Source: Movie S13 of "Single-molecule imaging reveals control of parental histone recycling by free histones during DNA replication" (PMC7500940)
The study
The authors film single DNA molecules being replicated in cell-free Xenopus laevis egg extracts, to follow what becomes of parental histones when replication forks reach nucleosomes. Lambda DNA (48.5 kbp) carrying sparse fluorescent nucleosomes is stretched to about 70% of its full length, tethered at both ends in a microfluidic channel, and imaged by TIRF microscopy. It is first licensed in one extract (HSS); replication is then started with a nucleoplasmic extract (NPE).

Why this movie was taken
It is one example from a set of individual fork-nucleosome encounters. Yellow: histone H4 labelled with Alexa Fluor 647 (H4-E63C). Red: Fen1-KikGR, a fusion protein that decorates replication bubbles (newly replicated DNA). Unlabelled nucleosomes from the extract are also present but not visible. Single merged view of one DNA molecule, lying lengthwise. The movie covers 10-62 min of the replication reaction in 35 frames, so about 1.5 min per frame (calculated). Scale bar 2 µm.

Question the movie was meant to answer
What happens to the labelled histone, and to the replication fork, when the two meet?

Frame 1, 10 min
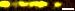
The DNA here is licensed and carries its parental histones, but no replication is visible yet. In HSS, ORC, Cdc6 and Cdt1 load MCM2-7 double hexamers onto the DNA. NPE then supplies the high CDK and DDK activity that converts some of them into paired CMG helicases, which move apart as sister forks. Fen1, which processes Okazaki fragment flaps and binds PCNA, coats the new duplex, so Fen1-KikGR should appear as a growing tract whose ends mark the forks.

A fork must strip each nucleosome to unwind its DNA. From other work, H3-H4 can be handed to the daughter strands through histone-binding replisome parts such as Mcm2, or lost to the extract's abundant chaperones. The labelled H4 could therefore stay in place behind the fork, be lost, or be pushed ahead of it, and the fork could pass or stall.

At 10 min H4 sits in separate places along the tether: a strong patch at one end, a smaller patch and a long cluster mid-molecule, and one isolated focus near the other end. The larger patches probably hold several nucleosomes too close to resolve. No Fen1-KikGR tract stands out, so origins have probably not fired, although strong H4 signal could hide a very small bubble.

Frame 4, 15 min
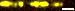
The DNA loses some labelled H4 before any fork can be seen. Between 10 and 12 min, the smaller mid-molecule patch loses the side facing the long cluster, and that stretch stays empty through 15 min while the rest of the patch persists. Because the loss happens within one frame interval and no Fen1-KikGR tract lies there, a passing fork is an unlikely cause. Histone chaperones or remodellers in the extract may have evicted or shifted one or a few nucleosomes, but bleaching of a few Alexa 647 dyes would look the same. This sets a fork-independent background against which later losses must be judged.

Elsewhere H4 largely holds its place. The long cluster intermittently resolves into two parts, consistent with separate nucleosome groups on a fluctuating tether. The isolated focus behaves the same way: it shows a side shoulder at 12 min and a separate faint spot on its outer side at 15 min. That spot carries the signature of dim H4, so the focus probably holds at least two nucleosomes, and nothing here shows an origin firing.

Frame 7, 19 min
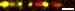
Two origins have fired, and parental H4 is disappearing where the new bubbles form. Between 15 and 16 min the half of the long cluster nearer mid-molecule collapses to one small focus, and a Fen1-KikGR tract appears in the gap. By 19 min the tract lengthens into the other half: H4 is lost from the fork-facing side while its far edge barely moves. This fits eviction at an advancing fork better than pushing nucleosomes ahead, with no obvious stall. Little H4 remains in the tract, so local transfer to daughter strands was probably inefficient here, with chaperones perhaps capturing the rest.

The isolated focus is a clear doublet at 16 min, then loses most of its H4 in one interval as a second tract appears by 18 min, leaving only a faint H4-like trace at its outer end.

Not all loss is fork-driven: the large end patch shortens and the smaller patch dims without Fen1-KikGR, so eviction or bleaching continues.

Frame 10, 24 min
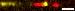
The first bubble's two forks now meet H4 with different outcomes. Its outward fork, facing mid-molecule, shows little advance until 22 min, then Fen1-KikGR extends about 0.2 µm toward the lone focus by 24 min as that focus dims sharply. A weak remnant, roughly a third as bright, stays in place at the tract edge, so this frame cannot separate partial eviction from dye blinking or DNA leaving the TIRF field. The smaller mid-molecule patch dims by a similar factor in the same interval with no fork near it, which favours a fork-independent cause. In another movie of this study, an H4 focus that no fork reaches also varies two- to threefold between frames. No H4 is pushed ahead of the fork.

The opposite fork gains a little ground as the H4 cluster shrinks by 22 min, then barely advances while a compact H4 focus persists at its edge. Its outer boundary never moves outward, again arguing against pushing. The fork may have slowed there, making "no obvious stall" less secure.

The end patch also fades without Fen1-KikGR, through eviction or bleaching; the surviving focus argues against uniform bleaching alone. The second bubble shows no net growth; its apparent shortening probably reflects DNA motion or compaction, or uneven Fen1 binding.

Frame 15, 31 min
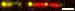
The first bubble's outward fork is now held up next to parental H4 that has not been removed. The focus at this tract edge recovers at 25 min, is bright by 27 min and stays to 31 min, while the Fen1-KikGR edge beside it barely advances. H4 was therefore probably still bound at 24 min but briefly dim, through dye blinking or DNA leaving the TIRF field. Local redeposition is possible but less likely. The focus shifts outward no more than its normal jitter, so pushing is not shown. Unlabelled nucleosomes or another block could also hold the fork.

At the opposite edge, H4 persists until 30 min, while the gap to the second bubble narrows only slightly, to about 0.7 µm. In the next interval Fen1-KikGR rises across that gap and H4 falls to about half without moving, now overlapping the tract. Converging forks may be replicating through this nucleosome, with some H4 lost and some perhaps retained, but one frame cannot establish transfer or fork fusion.

The end patch's brightness also recovers, so its earlier fading overstated histone loss.

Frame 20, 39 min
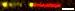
The two bubbles have merged, and the parental H4 caught between their converging forks is gone. At 33 min a weak H4 focus still sits at the junction, where Fen1-KikGR remains thin. By 34 min Fen1-KikGR bridges the junction with the weak H4 still inside it, and from 36 min the tract is continuous without an H4 focus. The 31 min overlap was therefore not lasting transfer: the histone was most likely evicted as the last parental DNA unwound, although bleaching could contribute. In other egg-extract work, converged CMGs can pass each other (PMC8056035) and are ubiquitylated by CRL2-Lrr1 and removed by p97 (PMC8682755).

The opposite fork remains stalled. Its Fen1-KikGR edge stays within about 0.1 µm of its 31 min position, beside a bright H4 focus of steady intensity. By 39 min the focus, this edge and the distant fork all shift 0.1 µm or so the same way, toward the tract's far end, so the tether moved and nothing was pushed. The distant outer fork shows no net advance either.

Away from forks, H4 brightness fluctuates, and the faint mid-molecule focus recovers repeatedly, so its apparent loss at 24 min was probably dimming.

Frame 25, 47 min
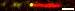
The merged bubble is still blocked beside its bright parental H4 focus, so this fork has now made almost no progress for more than 20 minutes. Forks in egg extracts typically copy 0.3-0.5 kb per minute (PMC6381796), so eight minutes of free movement should have added over half a micrometre. The H4 focus and the Fen1-KikGR edge shift slightly outward together at 44 min, when the end patch shifts the same way, and they are back by 47 min. That is tether movement rather than a fork pushing histones. The fork may be paused by the nucleosome, by unlabelled neighbours, or by a replisome defect. The distant fork does not advance either.

Far from any fork, the end patch stays bright until 44 min, then drops abruptly and remains faint at 47 min. The stalled focus stays bright through that drop, so it is not a loss of signal along the whole molecule. Fork-independent eviction, bleaching of a few remaining dyes, or DNA leaving the TIRF field could explain it, and the patch has recovered before. The faint mid-molecule H4 resolves into two foci, and the one nearer the fork lies about 0.4 µm farther from it from 44 min on. Because this H4 does not return when the stalled focus does, local DNA compaction or nucleosome movement ahead of the fork is possible, although one dim focus could also have replaced another.

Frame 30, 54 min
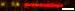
The stalled fork has escaped, and the parental H4 beside it is gone. Between 47 and 48 min the bright focus disappears as Fen1-KikGR reaches its position. The tract then extends by more than a micrometre by 51 min, and through 54 min no strong H4 focus returns within it. Eviction is the likeliest reading, because the loss coincides with fork release. Bleaching or another dim spell is less likely. Whether losing the nucleosome freed the fork, or a restarted fork removed it, happens too fast to order. No H4 rides ahead of the fork: the mid-molecule foci were already there and do not move outward with it.

The opposite end of the tract, static until now, also steps outward by about 0.4 µm between 47 and 50 min and, apart from a dip at 51 min, stays there. The two ends move apart, so the whole molecule did not simply drift. Fen1-KikGR brightness per length hardly changes as the tract grows by about a third, which fits added copied DNA better than stretching of the old tract.

The freed edge covers nearly 5 kb from 48 to 51 min, about 1.6 kb per minute against 0.3-0.5 kb per minute usual for this extract (PMC6381796). Slack released in the tether or delayed Fen1 binding probably contributes. From 51 min the fork slows sharply, short of the next H4.

The end patch brightens again at 48 min and flickers, so its 47 min drop was not full histone loss.

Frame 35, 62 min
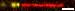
The fork now crawls toward the next parental nucleosomes, which are still bound when the movie ends. Its Fen1-KikGR edge gains only about 0.2 µm between 54 and 59 min. That is under 1 kb, or less than 0.2 kb per minute, below the ordinary 0.3-0.5 kb per minute of this extract (PMC6381796) and far slower than the burst after release. From 59 min the edge sits just short of the nearer H4 focus and shifts by no more than tether jitter. The fork may be slowing in chromatin ahead of that focus, but the time is too short to call a stall.

Both mid-molecule H4 foci flicker, then are bright by 60-62 min. The nearer one does not move outward, so pushing is again unsupported. Dye or TIRF fluctuation probably explains the brightening, although local redeposition of evicted H4 cannot be excluded.

No stable H4 focus reappears in the replicated tract, so parental H4 was mostly lost from this molecule, with no clear local transfer. Fen1-KikGR dims by about a quarter along the tract while the tract keeps its length, perhaps as Okazaki fragments mature and Fen1 leaves, or through bleaching. The distant fork holds the position it took after the release, and the end patch fluctuates without a clear net loss.

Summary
In this extract, licensed MCM2-7 is activated into paired CMG helicases, whose forks must disrupt nucleosomes as they unwind DNA. Fen1-KikGR reports the newly copied tract. H4 starts as several patches and one isolated focus (10 min). Some H4 is lost before any fork is visible (10-12 min). Two origins fire between about 15 and 18 min, and the H4 where the bubbles appear largely disappears (19 min). Their facing forks converge on a remaining H4 focus, which halves as Fen1-KikGR first crosses the gap (31 min), lingers weakly at the junction until 34 min and is gone by 36 min. The merged bubble's inward fork is held beside an H4 focus from about 24 to 47 min. That focus vanishes as the tract reaches its position at 47-48 min, and the tract lengthens quickly to 51 min. In the same burst the distant end, static until then, steps outward by about 0.4 µm. The inward fork then crawls at roughly 0.2 kb per minute and ends just short of the next H4 foci (62 min).

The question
The movie answers the question partly. Labelled H4 was mostly lost when replication reached it, as seen at bubble formation (15-19 min), fork convergence (30-36 min) and fork release (47-48 min). Eviction is the likeliest cause, although bleaching or blinking cannot be excluded in any single case. Overlap of H4 with the tract at 31-34 min was brief, and no stable focus remained in replicated DNA, so lasting local transfer is not supported. No focus was clearly pushed ahead. The fork was held beside H4 for more than 20 minutes, then moved on: stalling followed by histone loss. The frames show association, not that the nucleosome blocked it, and unlabelled histones are invisible.

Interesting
1. The fork's release and H4 loss coincide (47-48 min), followed by a tract gain of about 1.6 kb per minute from 48 to 51 min, several times the usual 0.3-0.5 kb per minute (PMC6381796). Fen1-KikGR stays equally dense as the tract lengthens, so simple stretching of the old tract is unlikely to explain it all. A tether or barrier may have let go, or Fen1 may have bound late to DNA already copied. I am confident of the timing, not the cause. Faster imaging with labelled CMG and a fixed DNA landmark would order the events.

2. The distant end stays near its early position from about 18 to 47 min, steps outward once at the release, then holds. At 70% stretch lambda DNA spans about 11.5 µm, nearly the whole field, so this fork probably lay close to the DNA end and its surface attachment. The outward step may be slack from the release or a last piece of copying. A damaged site or independent sister forks remain possible. Confidence in the arrest and step is good, in the cause low. Mapping the tether end and labelling CMG would separate these explanations.

3. H4 dims and recovers far from forks, especially in the end patch. An H4 focus untouched by forks in another movie of this study also varies two- to threefold between frames, so much of this is dye or TIRF fluctuation, probably mixed with some real remodelling or chaperone-driven loss. Confidence in histone turnover is low. Geminin-blocked reactions, two-colour histones and varied laser exposure would test it; adding or depleting free H3-H4 would test exchange.

